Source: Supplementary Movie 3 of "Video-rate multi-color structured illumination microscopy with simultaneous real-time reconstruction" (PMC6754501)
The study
The authors build a fast two-beam structured illumination microscope (SIM) with GPU-based reconstruction during acquisition, and try it on beads and living cells.

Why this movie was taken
It is the three-colour live-cell test. Living U2OS human osteosarcoma cells carry three dyes: SYTO 9 (nucleic acids; mostly DNA, with some cytoplasmic background because it also binds RNA weakly), MitoTracker Red (mitochondria and also endoplasmic reticulum) and Tubulin Tracker Deep Red (polymerised tubulin). Top row: Wiener-filtered wide-field; bottom row: fairSIM reconstruction. Columns: SYTO 9, MitoTracker Red, Tubulin Tracker, overlay (cyan, green, magenta respectively). Each SIM image uses nine raw frames per colour, 10 ms each; time-lapse at 2.4 SIM frames per second. Printed clock in min:sec, 00:00 to 03:05. Scale bars 5 µm. The first and last frames show different views; the system lets the operator move the stage and refocus, but the paper does not say whether this was done here.

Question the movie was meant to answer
What can be seen of the three stained structures over time in living cells, in wide-field and in SIM?

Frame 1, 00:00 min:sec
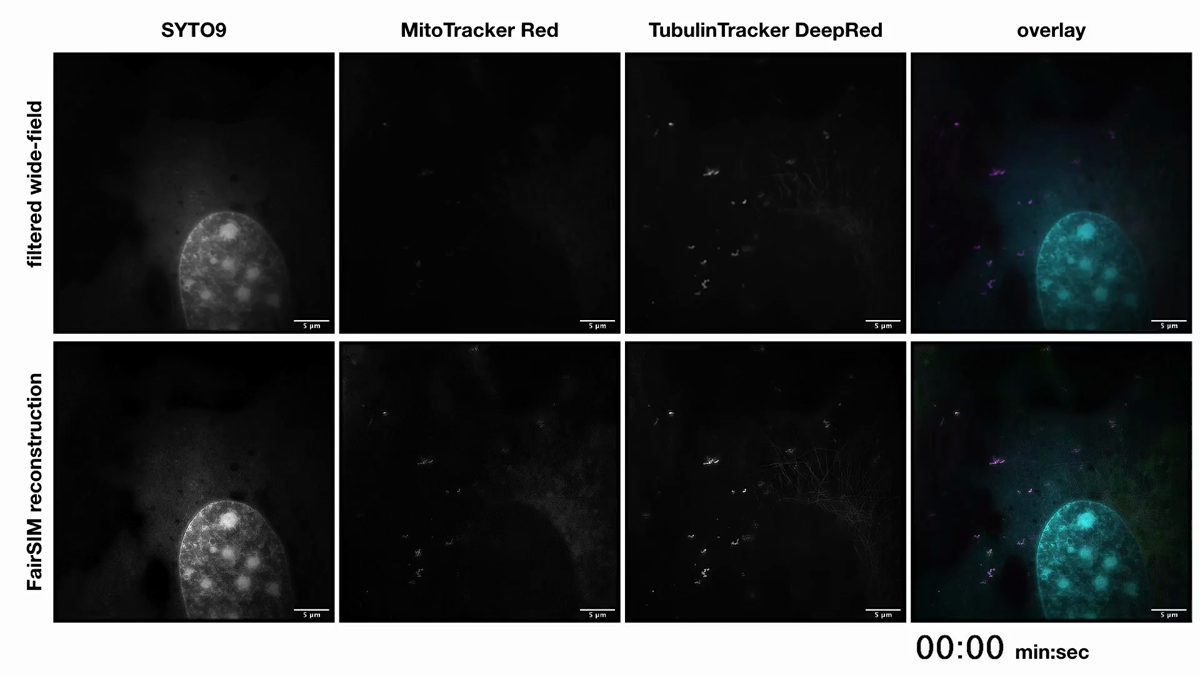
This is an adherent U2OS cell in interphase, with its genome enclosed in an intact nucleus and its cytoplasm organised by microtubules. In animal cells, these tubulin polymers grow and shrink over seconds to minutes and serve as tracks for motors that position mitochondria and spread the ER. The three dyes let the experiment follow chromatin, these organelles and their tracks together, and ask how much more SIM resolves than wide-field.

The nucleus shows no condensed chromosomes. SYTO 9 instead reveals a mottled chromatin network and a thin bright rim, probably heterochromatin packed against the envelope. The several large, rounded bright bodies are probably nucleoli, since the dye also binds RNA and human cells usually lack large chromocentres, but dense DNA is not excluded. The faint cytoplasmic haze fits RNA binding.

Microtubules skirt the nucleus on one side and fan outward; SIM separates individual filaments that wide-field largely blurs together. MitoTracker gives a weak, grainy signal in the same perinuclear region, more like ER than distinct mitochondria. The brightest tubulin-channel spots are short, scattered and partly shared with MitoTracker, so they are probably dye-loaded vesicles or aggregates rather than microtubules. One frame cannot show whether anything is moving.

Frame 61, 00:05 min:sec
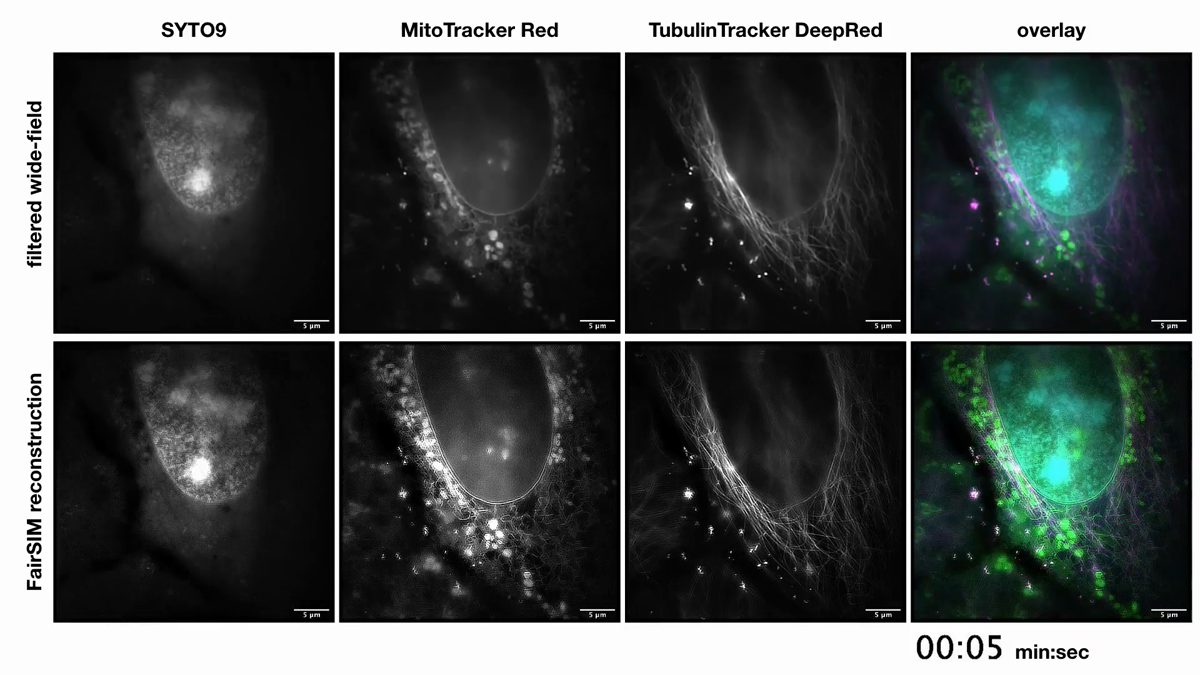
The view has moved to a different nucleus, probably in a neighbouring cell, so its new chromatin pattern is not a change in the first cell. The first nucleus held steady for about two and a half seconds, blurred, and came back about 12 µm nearer the centre of the view before the field moved on. Its SYTO 9 signal roughly doubled and the same microtubules brightened even more, so stronger light at the centre, and probably a small focal change, raised the signal; no organelle grew. MitoTracker was faint and did not fall at all in those first seconds, which suggests that the opening view had already been bleached before the movie began.

This cell is also in interphase, with finely granular chromatin and one dominant bright body, perhaps a nucleolus. Microtubules run in bundles along the nucleus and splay past its tip. MitoTracker outlines the nuclear envelope and a fine meshwork beyond it, as expected of ER, whose membrane is continuous with the outer nuclear membrane. The bright rounded bodies crowding beside the microtubules are probably mitochondria. U2OS mitochondria are often tubular, so these may be fragmented or swollen by stress, though dye-loaded vesicles remain possible.

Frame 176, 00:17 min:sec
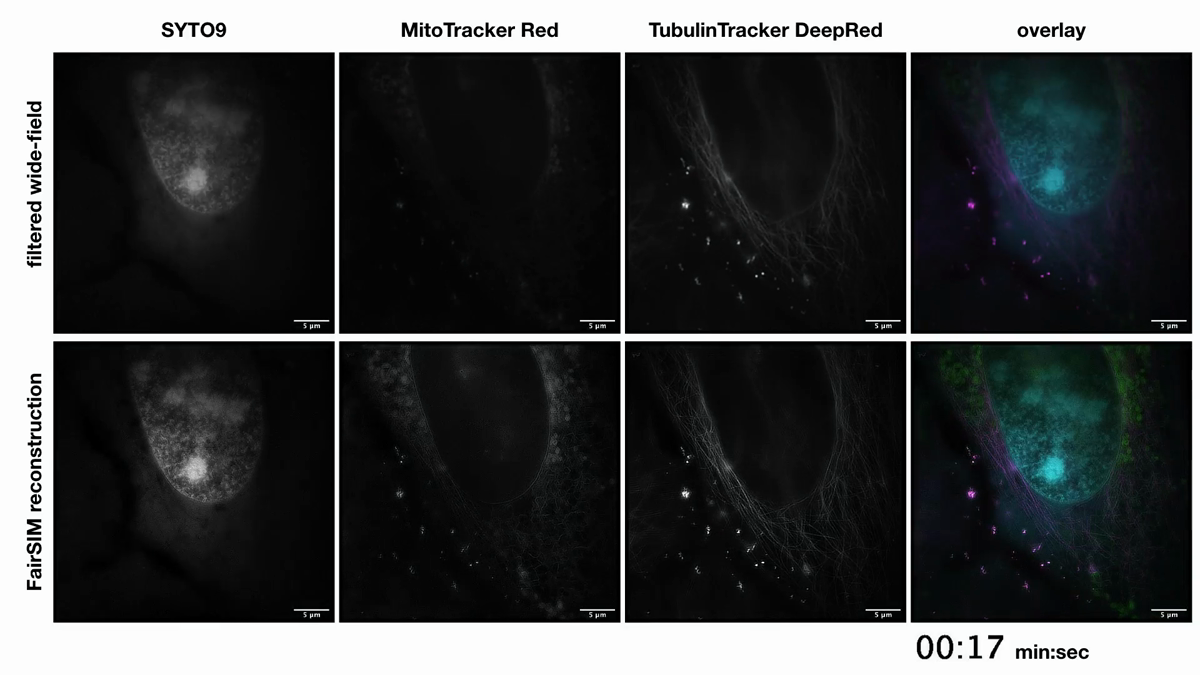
The cell's architecture holds over these 12 seconds while two of its dyes lose signal, most likely by photobleaching under repeated SIM exposures. MitoTracker falls fastest, halving in about three seconds and dropping to a fifth by about nine, while Tubulin Tracker takes about seven seconds to halve. SYTO 9 stays level until about 00:15, when nucleus and cytoplasm drop together to about 40% in one step and then recover to about 60% by 00:17. The chromatin texture is unchanged and the other two dyes show no such step, so the excitation for that colour was probably turned down.

The rounded MitoTracker bodies fade in place and persist best toward the edges of the view, as expected if light is strongest at the centre. Mitochondrial depolarisation could also release this dye, but no diffuse cytoplasmic rise accompanies the loss. As they fade, the remaining MitoTracker signal increasingly follows the microtubule bundle, through ER lying on these tracks or bleed-through from the tubulin dye. Microtubules likewise dim along their length without evident shortening, so this looks like dye loss rather than depolymerisation.

The scattered tubulin-channel spots barely move and outlast the filaments, supporting dye aggregates or stalled vesicles over actively transported cargo.

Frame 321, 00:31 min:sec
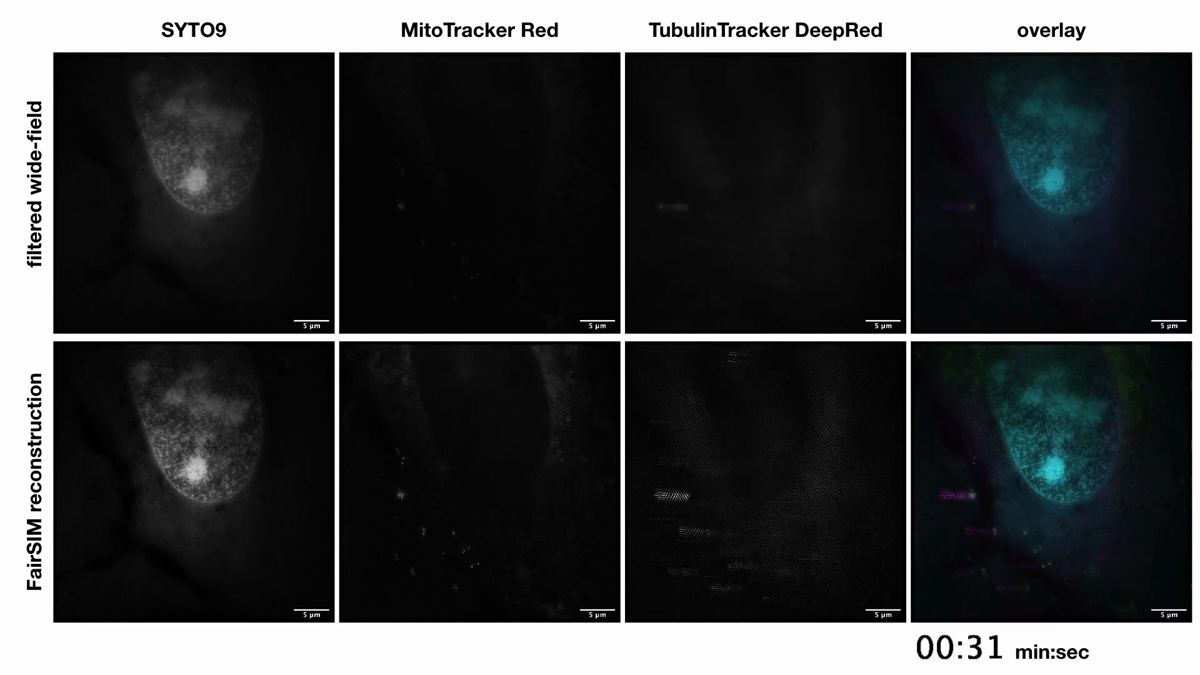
The cell stays in the same interphase arrangement while MitoTracker and Tubulin Tracker keep fading. Until 00:28 the microtubule bundles hold their paths beside the nucleus and dim along their whole length, which again favours bleaching over disassembly. Some of this stillness may come from the label itself: Tubulin Tracker Deep Red is a taxane-based probe, and taxanes stabilise microtubules. Dim, overlapping filaments would hide small changes at their ends, though.

The perinuclear MitoTracker signal is nearly gone. What remains near the centre follows the microtubules more and more closely and includes the scattered tubulin-channel spots, with spots and filaments keeping a similar ratio between the two channels. Bleed-through of the tubulin dye would explain this better than double staining, so the spots are dye deposits or vesicles whose MitoTracker content is uncertain. The SYTO 9 chromatin texture and main bright body also keep their positions and brightness, as expected when chromatin is confined to small local movements.

The sudden loss of filaments at 00:31 is not microtubule collapse. All the tubulin-channel spots smear in one direction by a similar length while the other channels stay sharp, so the stage probably began moving during that channel's exposures, if colours are recorded in turn.

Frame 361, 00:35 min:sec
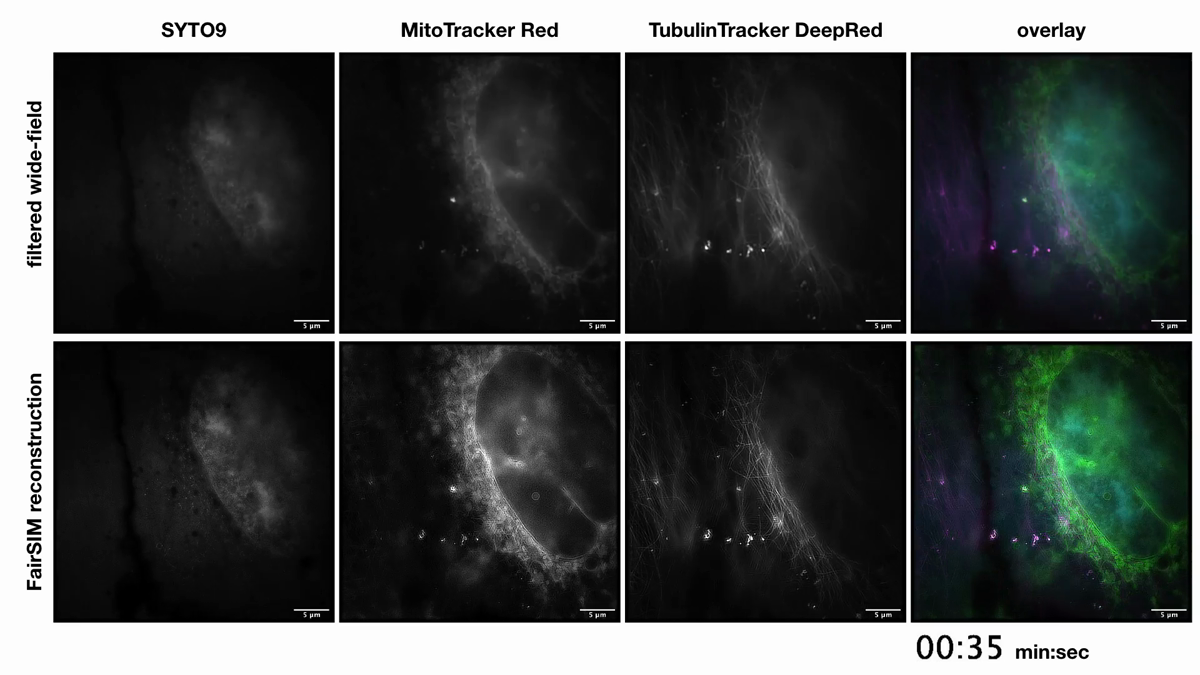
The stage has moved about 26 µm across the same cell to its border, so the returning signal is not recovery of bleached dye. Two neighbours abut here, separated by a dark cleft in the SYTO 9 cytoplasmic haze, and each keeps its own microtubule array. One is the cell just exposed: its nucleus slid out at the edge by 00:32, and its far cytoplasm, outside the earlier view, still carried a bright ER mesh and dense microtubules. The other cell is newly seen, with its nucleus in view, microtubules bundled along one nuclear flank and MitoTracker-rich membranes crowding there.

Strong and faded regions within one cell support light-driven local dye loss rather than a cell-wide mitochondrial or microtubule collapse. The decline now repeats: by 00:35 the rounded and curled MitoTracker bodies, probably mitochondria, have largely faded, leaving a finer ER-like mesh around the nucleus. Filaments dim too, especially in the neighbour, while chromatin texture sharpens, so a focal shift probably adds to bleaching.

A MitoTracker line crosses the nuclear area, perhaps a nuclear-envelope fold or ER lying over it. Bright tubulin-channel spots again stay put and outlast the filaments, consistent with dye deposits.

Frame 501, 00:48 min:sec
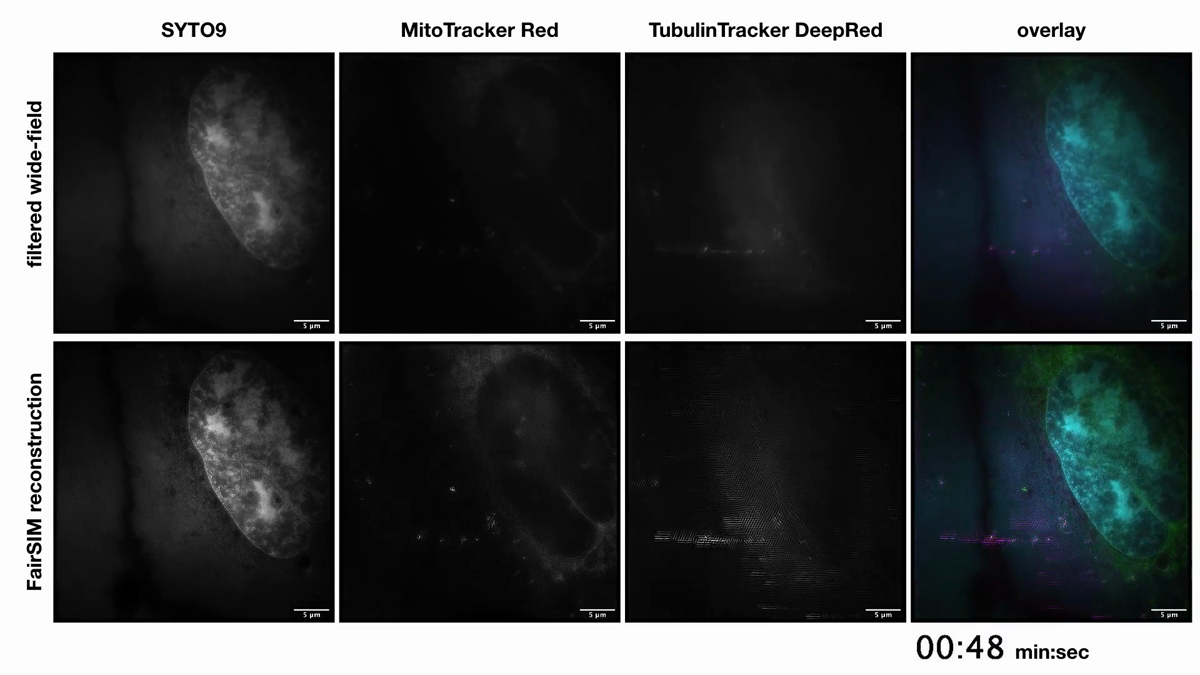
The two cells keep their interphase organisation while the focal level changes. By 00:37 the neighbour's microtubules are sharp again, and those of the main cell fan across the nuclear region as chromatin blurs. Bleached dye would not recover like this, so much of the neighbour's earlier dimming was focal. The plane probably dropped to the basal cytoplasm, where flat cells spread their microtubules beneath the nucleus. MitoTracker there reveals curled threads and a mesh across the nuclear region, probably mitochondria and ER lying below (or above) it.

SYTO 9 brightens about 1.5-fold between 00:36 and 00:38, in the nucleus and in both cells' cytoplasm alike, while the other two dyes keep fading. A jump so even across two cells is probably stronger excitation for that colour, not dye uptake.

By 00:42 the focus is back at the nucleus: SYTO 9 resolves a chromatin network, a thin peripheral rim and bright bodies, and only the flank bundle of microtubules stays distinct. MitoTracker continues to fade, but a line still runs inward from the nuclear edge, and by 00:47 SYTO 9 shows paired rim-like lines along it. This favours a fold of the envelope lined by chromatin over ER lying across the nucleus. Dark specks in the cytoplasmic haze may be vesicles excluding SYTO 9.

At 00:48 the tubulin spots streak in one direction while chromatin stays sharp, as before the previous field change, so this again indicates stage movement rather than microtubule collapse.

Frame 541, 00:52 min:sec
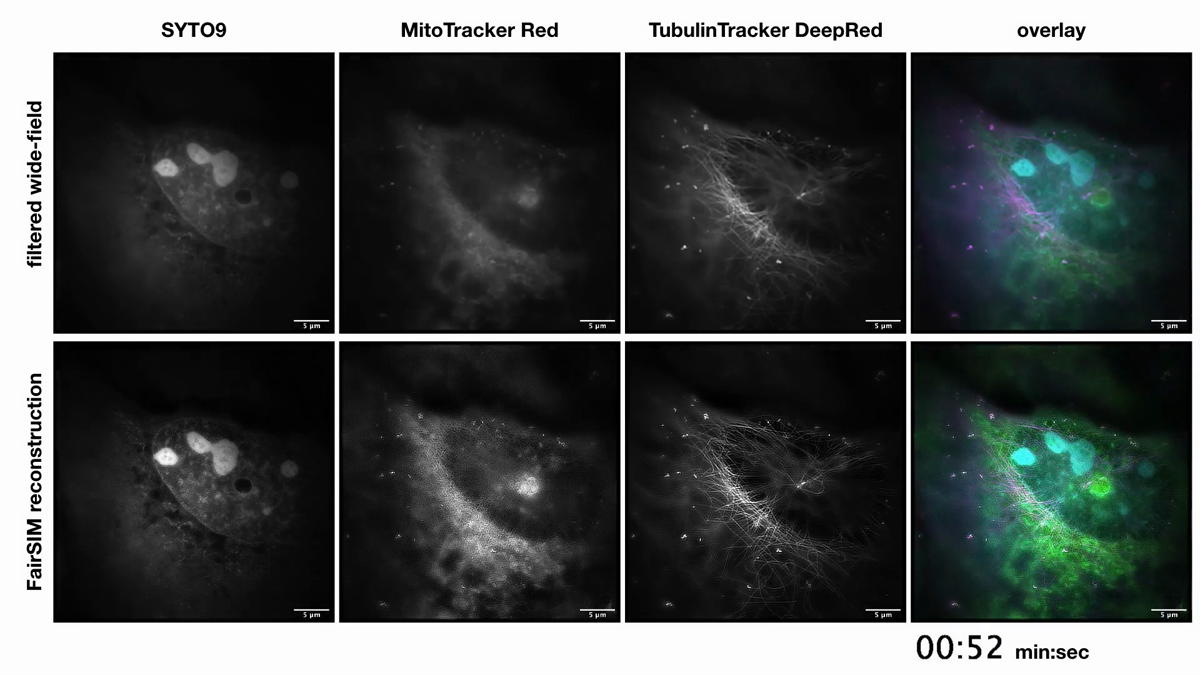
The stage carried the view to a fresh interphase cell. On the way, at 00:49, the earlier nucleus slid past the centre of the view, recognisable by the same MitoTracker line and chromatin bodies. Its SYTO 9 signal rose about three-fold simply because light is stronger there. The MitoTracker line now clearly runs from a notch between two rounded nuclear lobes, which supports a deep fold of the envelope, and bright, ring-like mitochondria lie along the flank that had been out of view. By 00:51 the new cell had settled into place.

SYTO 9 fills three compact, smooth bodies far more strongly than the surrounding nucleoplasm. They are probably RNA-rich nucleoli, although dense DNA remains possible. Near them, a round SYTO 9 void coincides with a MitoTracker-rich body, so cytoplasmic membranes probably occupy a pocket in the nucleus. Microtubules converge on a bright spot beside it, suggesting a centrosome lying in or against that pocket; one view cannot establish depth.

Other microtubules arch along the nuclear flank, where MitoTracker forms a dense, grainy crescent resembling ER with crowded mitochondria. Beyond it, this membrane network surrounds rounded unstained spaces, perhaps vacuoles or large endosomes. MitoTracker and filament signals already dim in place by 00:52, again favouring bleaching over reorganisation.

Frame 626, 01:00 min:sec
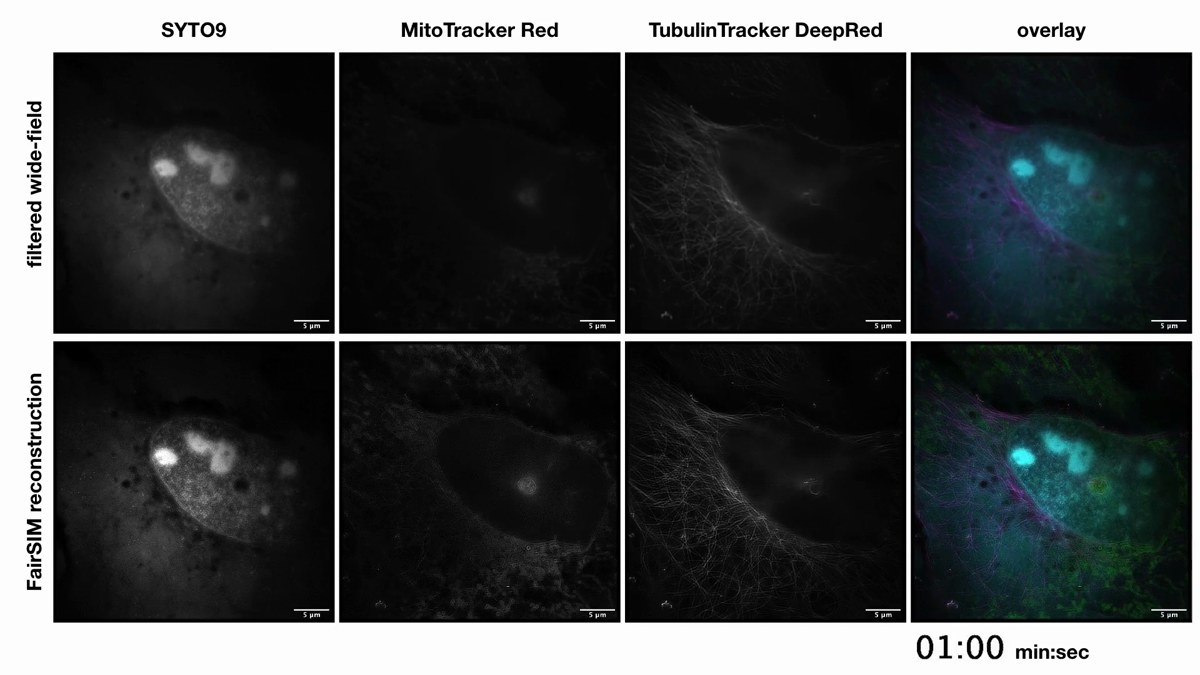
The cell keeps its interphase layout while the focal plane drops, probably toward the dish. By 00:53 microtubules fan from the nuclear flank into the thin peripheral cytoplasm, and the neighbour across the cleft gains sharp MitoTracker threads. Microtubules could not grow such a network in a second. Most tubulin-channel spots vanish with the same shift, so they probably sit on or near the cell's upper surface, as dye deposits would.

MitoTracker now outlines the nuclear envelope, and the enclosed membrane body stays in place, ring-like in SIM, so the pocket extends through some depth of the nucleus. The microtubule focus beside it loses most of its sharp arms, suggesting that the centrosome lies higher, near the pocket's mouth.

From 00:53 MitoTracker fades quickly and the microtubules more slowly, along stable paths, again favouring bleaching. SYTO 9 persists, but the probable nucleoli lose contrast against increasingly granular chromatin; small focal drift or dye redistribution could explain this.

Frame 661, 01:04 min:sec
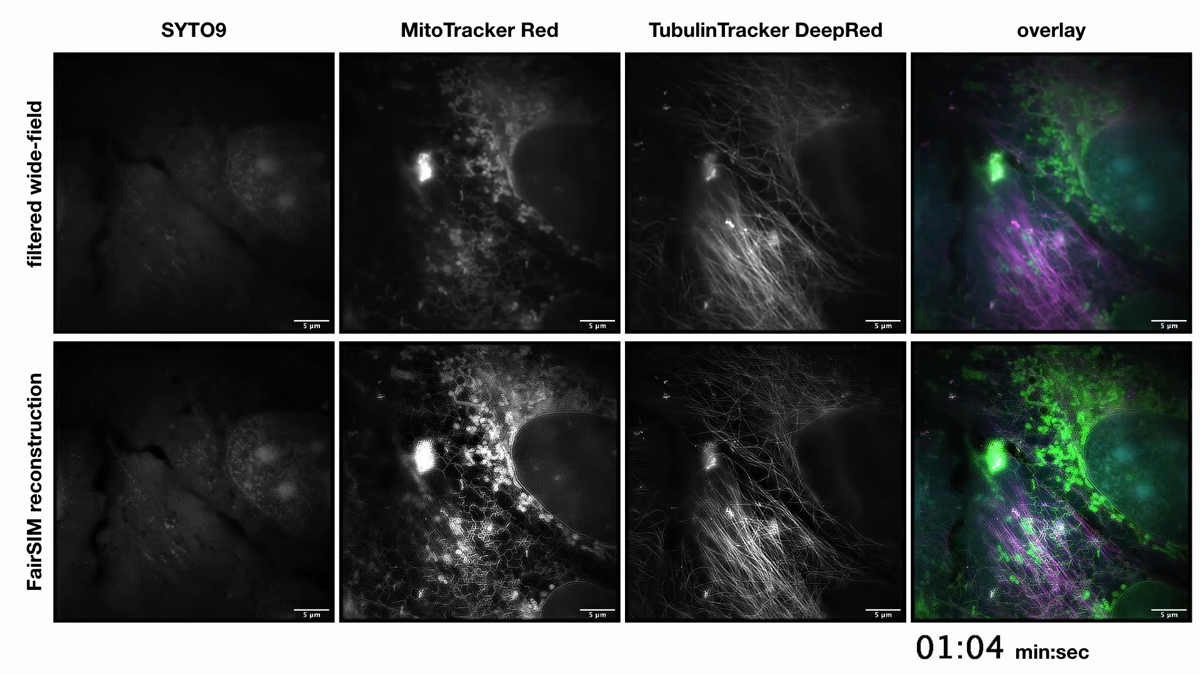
The first stage move gives another control within one cell. At 01:01 the same nucleus, recognisable by its enclosed membrane pocket, has shifted by about 17 µm to reveal cytoplasm at its far end, previously outside the view. There MitoTracker shows bright elongated mitochondria against the envelope, and microtubules fan out strongly. The faded and bright regions belong to one cell, so cell-wide depolarisation or depolymerisation is unlikely and local bleaching is well supported. A SYTO 9 body in this nucleus brightens more than four-fold as it moves from the edge to the centre of the view, so nuclear brightness here depends strongly on where the light falls.

After a second move, new cells meet along dark clefts in the SYTO 9 haze. Rounded MitoTracker bodies, probably mitochondria, crowd one nucleus; they are rounded when first viewed, so direct imaging probably did not cause that shape. SIM also resolves a polygonal mesh of thin tubules, characteristic of peripheral ER. A neighbour carries dense, roughly parallel microtubule bundles, perhaps favoured by the taxane-based probe. The compact mass bright in both MitoTracker and tubulin channels may be debris or aggregated dye. Nuclear SYTO 9 is much weaker here, as expected for a nucleus at the dim edge; uneven uptake is not needed to explain it.

